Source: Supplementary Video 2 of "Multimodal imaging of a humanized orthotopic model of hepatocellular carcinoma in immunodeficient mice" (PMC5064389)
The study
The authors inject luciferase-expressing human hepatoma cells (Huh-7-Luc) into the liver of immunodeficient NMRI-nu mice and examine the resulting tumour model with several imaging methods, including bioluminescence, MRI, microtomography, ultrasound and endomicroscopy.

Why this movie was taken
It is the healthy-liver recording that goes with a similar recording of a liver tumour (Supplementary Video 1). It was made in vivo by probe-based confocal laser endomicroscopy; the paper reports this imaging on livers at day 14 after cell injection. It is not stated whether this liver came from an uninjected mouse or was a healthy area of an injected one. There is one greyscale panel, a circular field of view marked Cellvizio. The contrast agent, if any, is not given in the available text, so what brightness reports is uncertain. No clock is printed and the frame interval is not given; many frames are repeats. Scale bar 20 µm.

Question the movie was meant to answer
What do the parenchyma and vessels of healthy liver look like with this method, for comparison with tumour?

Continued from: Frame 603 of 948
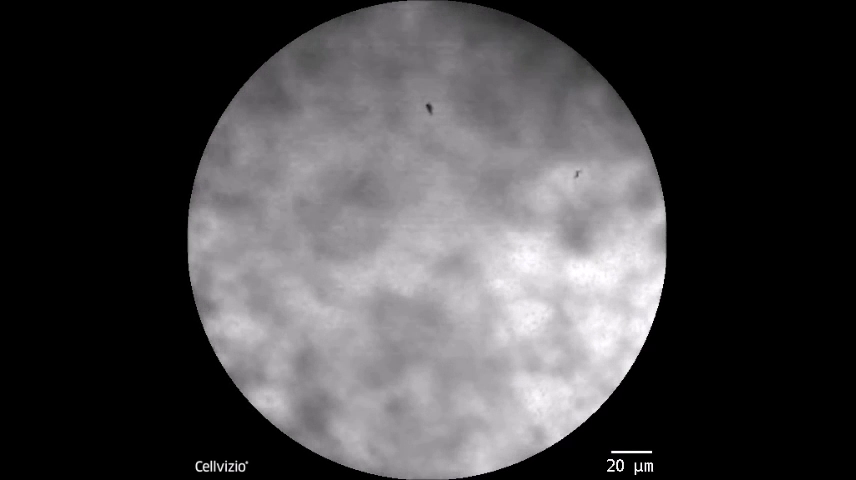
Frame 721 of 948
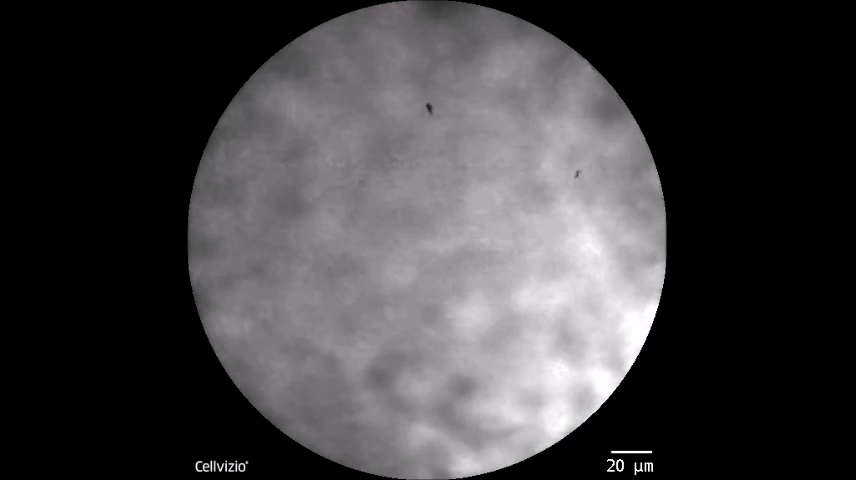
The liver keeps sliding passively beneath the probe. The parenchyma can be followed throughout, moving about 70, 70, 70, 65 and 90 µm over successive stretches, mostly the same way. A dark patch and a dim triangular area enter and travel together. Their separation, roughly 125 µm, changes by only a few per cent, so the parenchyma moves as a sheet. Such long one-way travel suits a probe being drawn across the surface better than breathing alone, which would bring the tissue back.

The dark patch, about 30 by 40 µm, keeps its low signal throughout, so it belongs to the tissue. It is large for one mouse hepatocyte, and a small vein cut across is the likelier reading. Two bright bodies, each about 20 µm wide and so near hepatocyte size, also travel with it, but lose brightness as they leave the brightest margin. That margin stays bright while tissue passes, so probe contact or depth contributes. This weakens my suggestion that brightness there shows neighbouring hepatocytes differ in signal.

The final parenchyma has dim spots about 10–15 µm wide between bright patches, possibly sinusoids or nuclei. No blood flow is resolved.

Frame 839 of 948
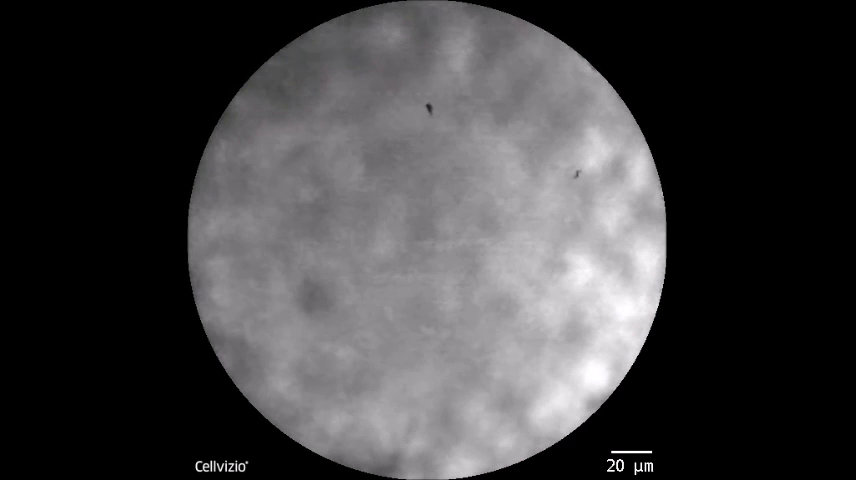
The liver slides passively under the probe, about 250 µm overall and mostly one way, but it also twitches. Several times the whole sheet jerks sideways by roughly 15–45 µm and largely returns within a few frames. These jerks recur about every 24–25 frames, so breathing probably causes them, while slow probe movement accounts for the steady travel. Without a clock the rate cannot be checked.

Two bright bodies can be followed through much of the interval. The larger measures roughly 17 by 25 µm, close to hepatocyte size, and their centres stay 33–36 µm apart, so this tissue is not visibly rearranging. Both fade as they leave the brighter side, while newly arriving bodies there are bright. Probe contact or depth therefore probably sets much of their brightness, and their fading is weak evidence for dye loss.

A round dim spot about 16 µm wide enters and travels with the tissue, becoming clearer. It is large for a mouse hepatocyte nucleus or a sinusoid, so a small vessel in cross-section or a weakly labelled hepatocyte fits better. No blood flow is resolved.

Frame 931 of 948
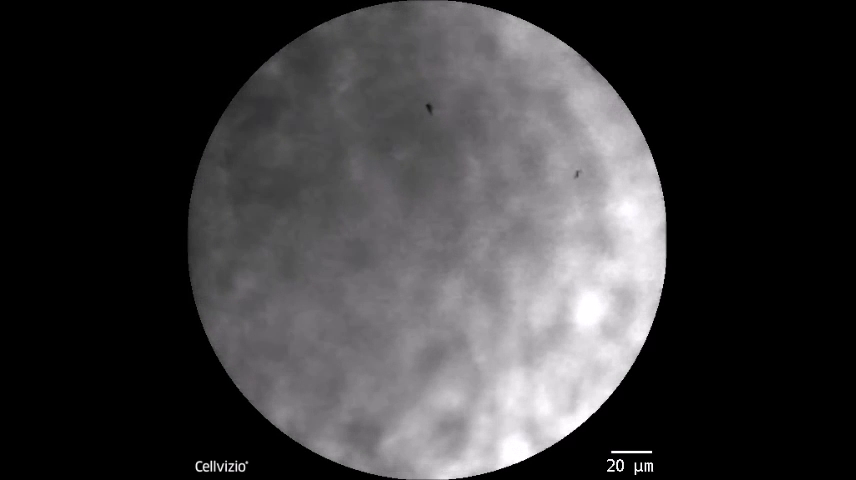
The liver rocks beneath the probe and then nearly settles. The parenchyma moves back by about 25 µm, then roughly 50 µm in another direction, then returns by about 25 µm, with a final shift of about 5 µm. Brief jerks of the whole sheet keep recurring at about the same 25-frame spacing, so breathing, with some probe rocking, is the likeliest cause.

One very bright body, about 14 by 19 µm and thus small for a whole hepatocyte, stays intense while its surroundings move with it. Its contrast therefore belongs partly to the tissue, tempering my last note's emphasis on probe contact. It could be part of a signal-rich hepatocyte. Bright spots of 5–20 µm seen in mouse liver with indocyanine green were possibly collected bile (PMC5396307), but the agent here is unknown. A dye-filled vessel is unlikely if vessels are dark. An earlier bright body appears to dim as it leaves the bright side, so contact or depth still matters.

The spacing between the bright body and a dim spot grows by about 14%, then partly recovers. Scan distortion could explain this, though brief tissue strain is possible. The opposite side darkens, probably from tilt or depth. No blood flow is resolved.

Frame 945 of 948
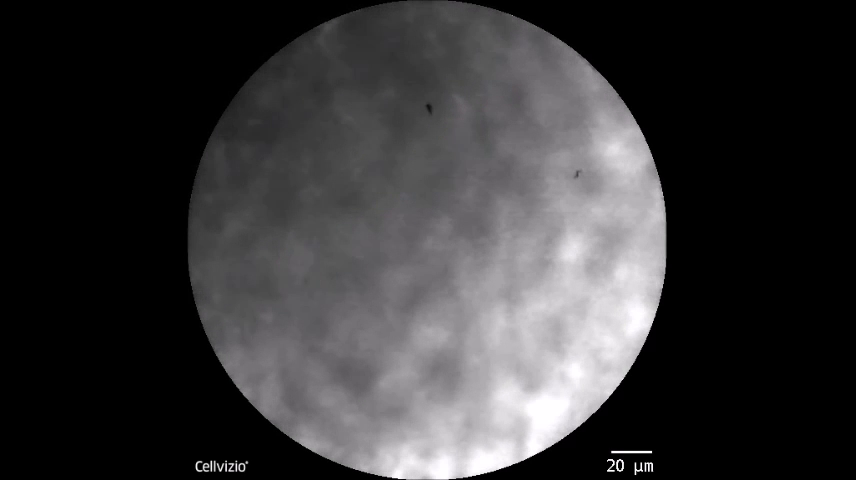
The liver mostly settles beneath the probe, apart from one quick passive slip. The parenchyma first shifts by only about 4–6 µm per step, then slides about 25 µm and steadies, again fitting breathing or probe rocking. Two bright bodies and two dim spots about 44 µm apart travel together, so the cells keep their arrangement and the spacing change I noted last was probably scan distortion.

The very bright body no longer stays intense. It shrinks by about a third while the tissue barely moves, then fades after the slip, with its dim neighbour still beside it. Sideways travel alone cannot explain this. A small structure leaving focus is likelier than dye loss, since much of the field also darkens. Newly arrived tissue at the bright margin holds a patch about 20 by 16 µm, possibly one hepatocyte.

No blood flow is resolved. Signal lying mainly in hepatocytes, with vessels dark, remains the better reading given the dark vessels of the companion tumour recording, but the unknown agent keeps it an inference.

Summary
Healthy liver exchanges material between blood and hepatocytes across plates of cells lined by sinusoids. Here the parenchyma moved passively beneath the probe and did not visibly rearrange: left and right halves of the field usually moved within about 1 µm of each other. No clock is available, so I give frame numbers. At frame 1 the tissue was a blurred mosaic of patches about 10–20 µm across. Through frames 47–185 it slid mostly as a sheet, exposing dim bodies, including a blunt-ended one about 70 µm long (129) and an oval with an inner spot (159). A straight dim tract between brighter strips (near 297) was followed by a branching dark hub with strips fanning around it (335–347). Slides and rests continued through frames 413–537. A dim channel about 25 µm wide crossed between frames 547 and 577. Travel was mostly one way, probably a moving probe, with jerks about every 24–25 frames late in the movie, probably breathing. By frame 945 much of the field was dark, probably from tilt or depth.

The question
The movie answers this partly. Healthy parenchyma appears as a soft, continuous mosaic of bright patches, many 15–35 µm across, the size of one or two mouse hepatocytes, separated by dimmer gaps. Vessels are few and faint. The likeliest are the branching hub with arms 15–20 µm wide (335–347) and the broad channel (565), each about 15–25% darker than its surroundings. Sinusoids are hinted at by tracts about 10 µm wide or less (297, 523, 537). In the companion tumour recording, sharper branching vessels, many about 13–24 µm wide and 25–50% darker than the tissue, cross the field. Dark vessels there make signal in cells, not plasma, the better reading here; nude-mouse liver looks alike late after fluorescein (PMC5396307). The agent is unknown and no wall, flow or blood cell is resolved. Brightness also depends on contact and depth, so vessel pattern is a safer basis for comparison than brightness.

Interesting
First, the hub at frames 335–347, with joining dim arms and strips fanning around it, resembles a central vein with converging sinusoids. I am fairly sure that it is a vessel, less sure which kind, because motion was fast. A plasma tracer with a glutamine synthetase stain afterwards would identify it.

Second, the dim oval at frame 159, about 30 by 40 µm, holds an off-centre brighter spot that keeps its place. It is about twice as wide as a mouse hepatocyte, so a vein in cross-section with fixed material is likelier than one cell. Confidence is low, from one example. A nuclear dye and depth stacks would test it.

Third, whole-field jerks that largely return recur about every 24–25 frames, clearest after frame 750. Breathing is the likeliest cause, on top of slow probe travel. Confidence is moderate, since no clock is shown. A simultaneous respiration trace would settle it.

